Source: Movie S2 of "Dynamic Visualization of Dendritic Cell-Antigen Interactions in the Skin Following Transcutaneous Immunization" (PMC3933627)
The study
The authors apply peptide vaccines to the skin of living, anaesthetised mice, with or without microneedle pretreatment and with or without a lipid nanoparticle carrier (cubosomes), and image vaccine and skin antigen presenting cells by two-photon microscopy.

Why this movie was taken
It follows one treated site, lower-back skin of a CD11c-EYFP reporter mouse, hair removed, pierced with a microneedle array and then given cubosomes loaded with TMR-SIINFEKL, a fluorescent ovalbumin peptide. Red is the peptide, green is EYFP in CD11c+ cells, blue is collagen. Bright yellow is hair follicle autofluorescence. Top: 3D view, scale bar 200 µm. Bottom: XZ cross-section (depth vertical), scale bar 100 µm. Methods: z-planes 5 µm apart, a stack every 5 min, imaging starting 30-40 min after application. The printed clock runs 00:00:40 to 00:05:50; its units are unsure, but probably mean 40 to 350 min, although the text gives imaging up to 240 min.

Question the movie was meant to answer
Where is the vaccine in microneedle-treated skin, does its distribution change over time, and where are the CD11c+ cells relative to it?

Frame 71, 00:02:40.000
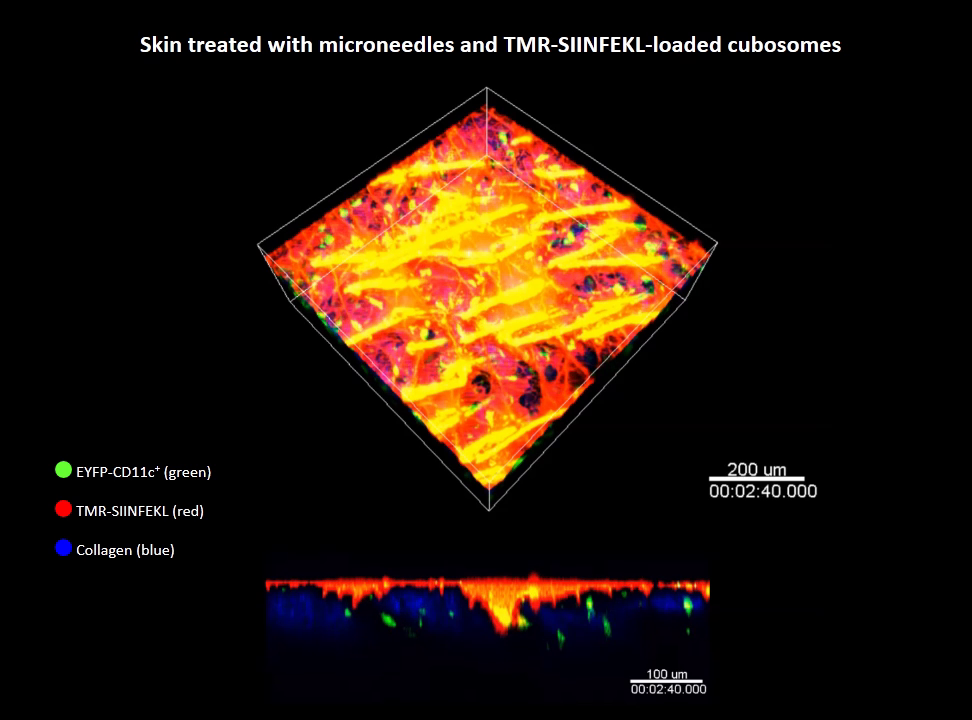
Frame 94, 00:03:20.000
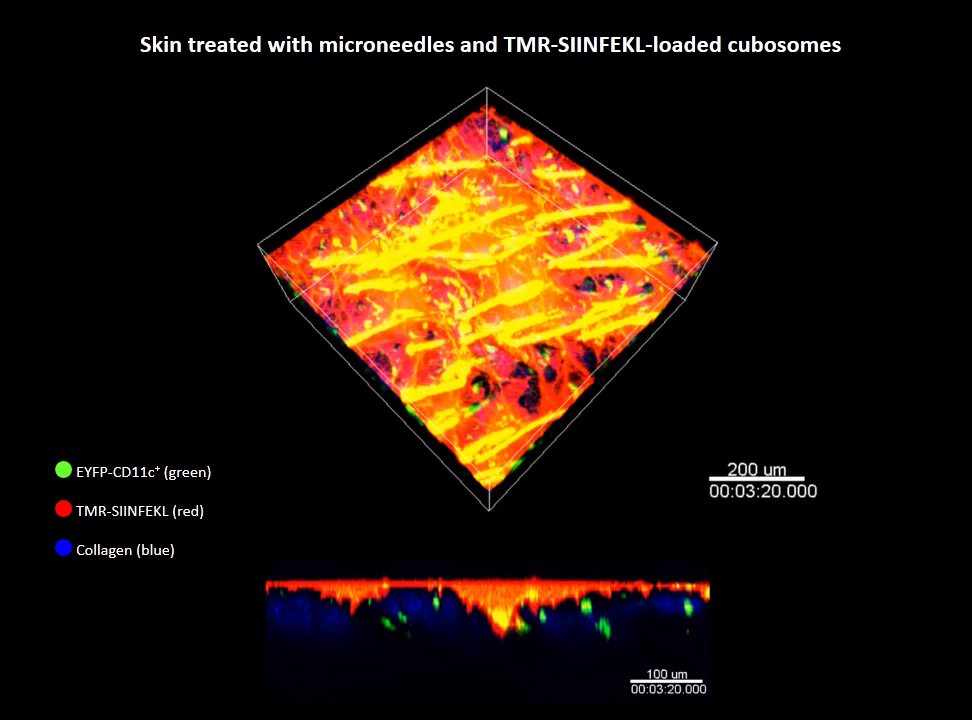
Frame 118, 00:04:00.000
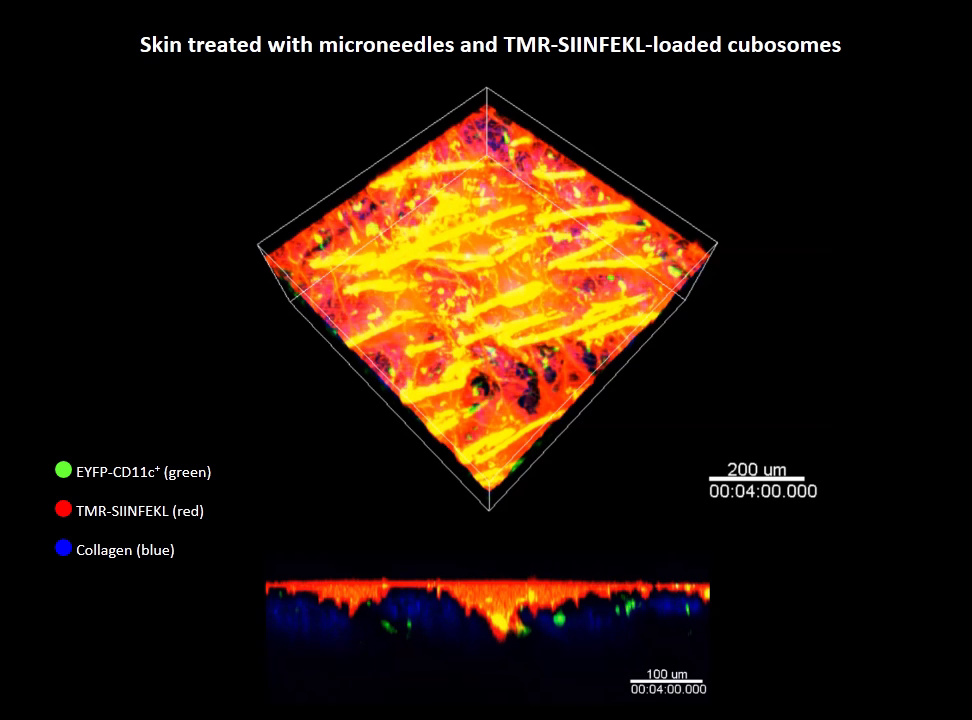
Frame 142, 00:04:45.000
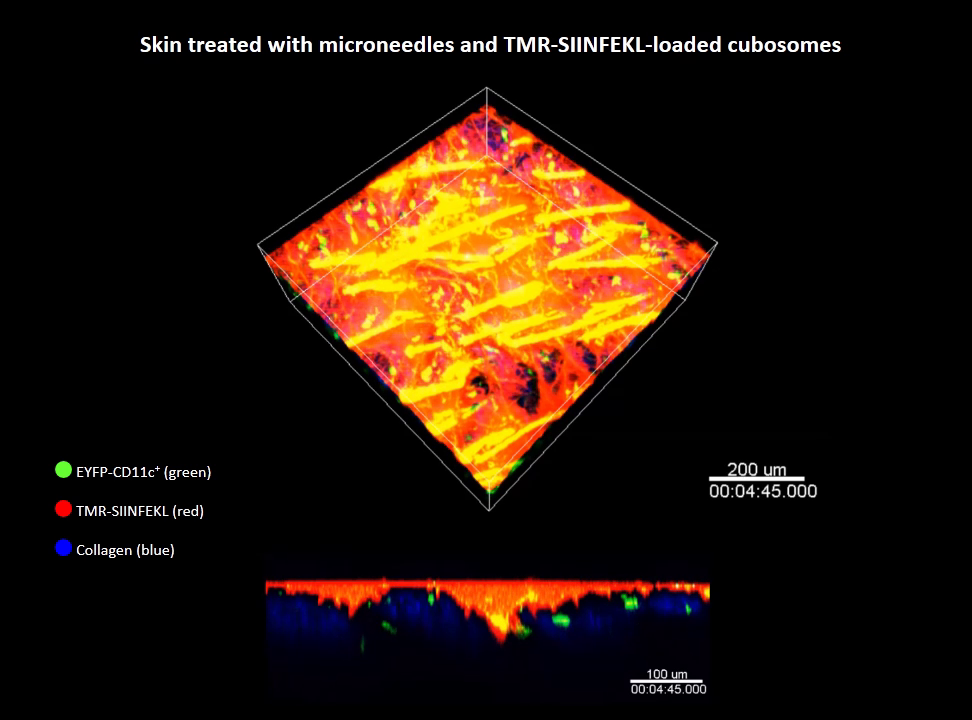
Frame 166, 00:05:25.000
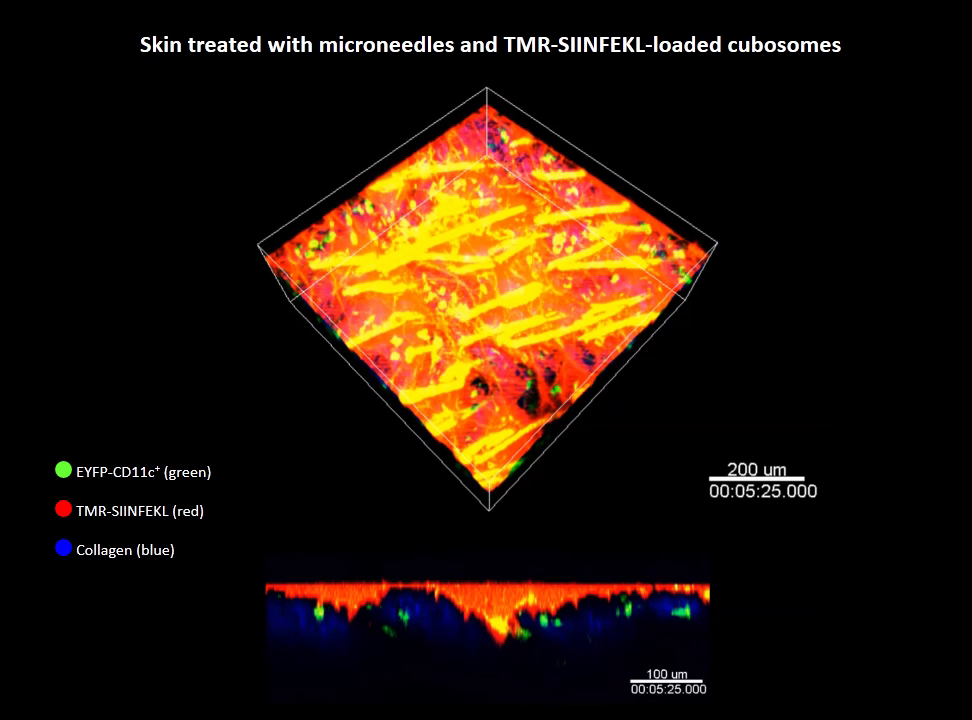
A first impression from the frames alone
Cell-sized bodies with combined peptide- and CD11c-channel signal become more conspicuous over the former pit. Seen: as peptide covers the surface, rounded or curved bodies with mixed peptide/EYFP display colour appear among the hairs. They are most conspicuous after about 00:04:00 and change outline and place between stacks, unlike the long straight hairs, so not all of them can be fixed hair autofluorescence. Inference: they may be CD11c+ cells lying within or just under the peptide layer, cells that have bound or taken up peptide, or shallow cells seen through a thicker film. The notes treated the loss of separately visible cells as masking. If these bodies are CD11c+ cells, many were recoloured rather than hidden, and some may have moved closer to the peptide. The single XZ section does not sample most of them. Projection overlap remains a strong alternative.

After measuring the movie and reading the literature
Yellow colour of moving cells follows peptide film
The moving yellow spots over the needle hole are most likely skin immune cells that were already visible in green and look yellow wherever the overlying red peptide signal saturates the display, so the colour cannot show peptide uptake, and their depth remains unresolved.

What could not be tested comes first. Whether the yellow bodies contain peptide, and at what depth they lie, cannot be measured here, because the 3D view adds channels along the line of sight and its red is clipped. The single cross-section did not support my first reading that the cells stay below the film. That count excluded red objects by construction. Without the gate, detections inside the layer rise from 50 of 104 to 210 of 314. Most are weak and many sit on the layer's lower edge; among bright ones, 7 of 16 early and 21 of 76 late are inside, with 48 of 76 below. Depth is unresolved.

The bodies themselves are real and motile. The pit-edge green pattern falls to a correlation of 0.37 over 40 min, while hairs hold 0.88. They are therefore not hair autofluorescence. That they are CD11c+ cells is inferred from motion, shape and the authors' labelling; autofluorescent dermal cells are known in wild-type skin.

Their yellow colour is not a late property of the cells. It follows local red at every time: in clipped surroundings 228 of 236 detections are yellow at 40-65 min and 1014 of 1022 at 290-345 min; in low-red surroundings 7 of 113 and 0 of 22. These are detections per stack in one movie of one site, not separate cells, and the late low-red sample is small. The film spreads, red-clipped pixels rising from 0.35 to 0.77 of hair-free area, so more bodies become yellow, while whole-view numbers do not rise and green brightness is steady. A small red excess of bodies over surroundings persists, so uptake or contact in some cells is not excluded.

Gathering at the pit edge is open: counts rise from 7.8 to 12.8 at one threshold and stay at 8.8 and 8.9 at another. Fig. 3C,D resemble this field by hair landmarks and 3D shows many irregular cells beside the pit, but my cell-level match failed its control.

The source reports proximity, DDC counts raised against controls, colocalization, leakage of red into green, and peptide in langerin+ DDC by flow. Uptake thus has separate support in the paper; this view's colour adds none. I accept that visible cells were recoloured rather than lost, and leave movement into the film and uptake undecided. Raw stacks and a treated non-reporter mouse would settle both.

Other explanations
1. Peptide uptake makes bodies yellow: about 10% as main cause. For: paper's colocalization and flow uptake (Figs 4-7), small positive red excess. Against: yellow off film 0 of 22 late. Untested under clipping; uptake by some cells is quite compatible.
2. More cells within or touching the film late: about 35% as an additional effect, raised from 15%. For: in-layer XZ detections 50/104 to 210/314, 7/16 to 21/76 at green >150 (in share this falls, 44% to 28%); straddling 9 of 49 at 170-205 min. Against: thicker film contains fixed cells without any moving, and its leakage texture passes the loose threshold; the share in layer falls at the strict one.
3. Gathering at the pit edge: about 25%. For: 7.8 to 12.8 and Fig. 3D versus 3C by eye. Against: 8.8 to 8.9 at the other threshold; early flattening of skin.
4. Hair autofluorescence for the motile bodies: under 5%; hair pattern stays correlated at 0.88 over 40 min, bodies at 0.37.
5. Leakage of red into green creating discrete moving bodies in the 3D view: about 5%; it does lift background and contaminates XZ detections.
6. Autofluorescent macrophages or other leukocytes: about 10%; wild-type autofluorescent dermal cells are known.

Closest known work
PMC3933627 (opened, source): same experiment; DDC near and colocalized with vaccine, leakage named. PMC2583051 (opened at passages) is the nearest other paper: CD11c-YFP dermal DC crawl, become dendritic-shaped on meeting Leishmania, about 20% take up inert beads, and wild-type skin holds autofluorescent dermal cells; differs in having no film, peptide or microneedle pit. PMC3280984 seen in search only. What is left as new is only that colour in this view tracks local red, a point about display, not biology.

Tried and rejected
Red-gated XZ count as proof that cells stay below the film: circular, withdrawn. Cell-by-cell match of Fig. 3D to the movie: failed, best-fit scores peaked at unrelated stacks (0.090 at 120 min, 0.083 at 345) and jittered points reached 0.082. Red in body versus shell as an uptake test: red clips. Count at one threshold as gathering: vanishes at the next. XZ mean distance below film: no clear trend, and red-gated.

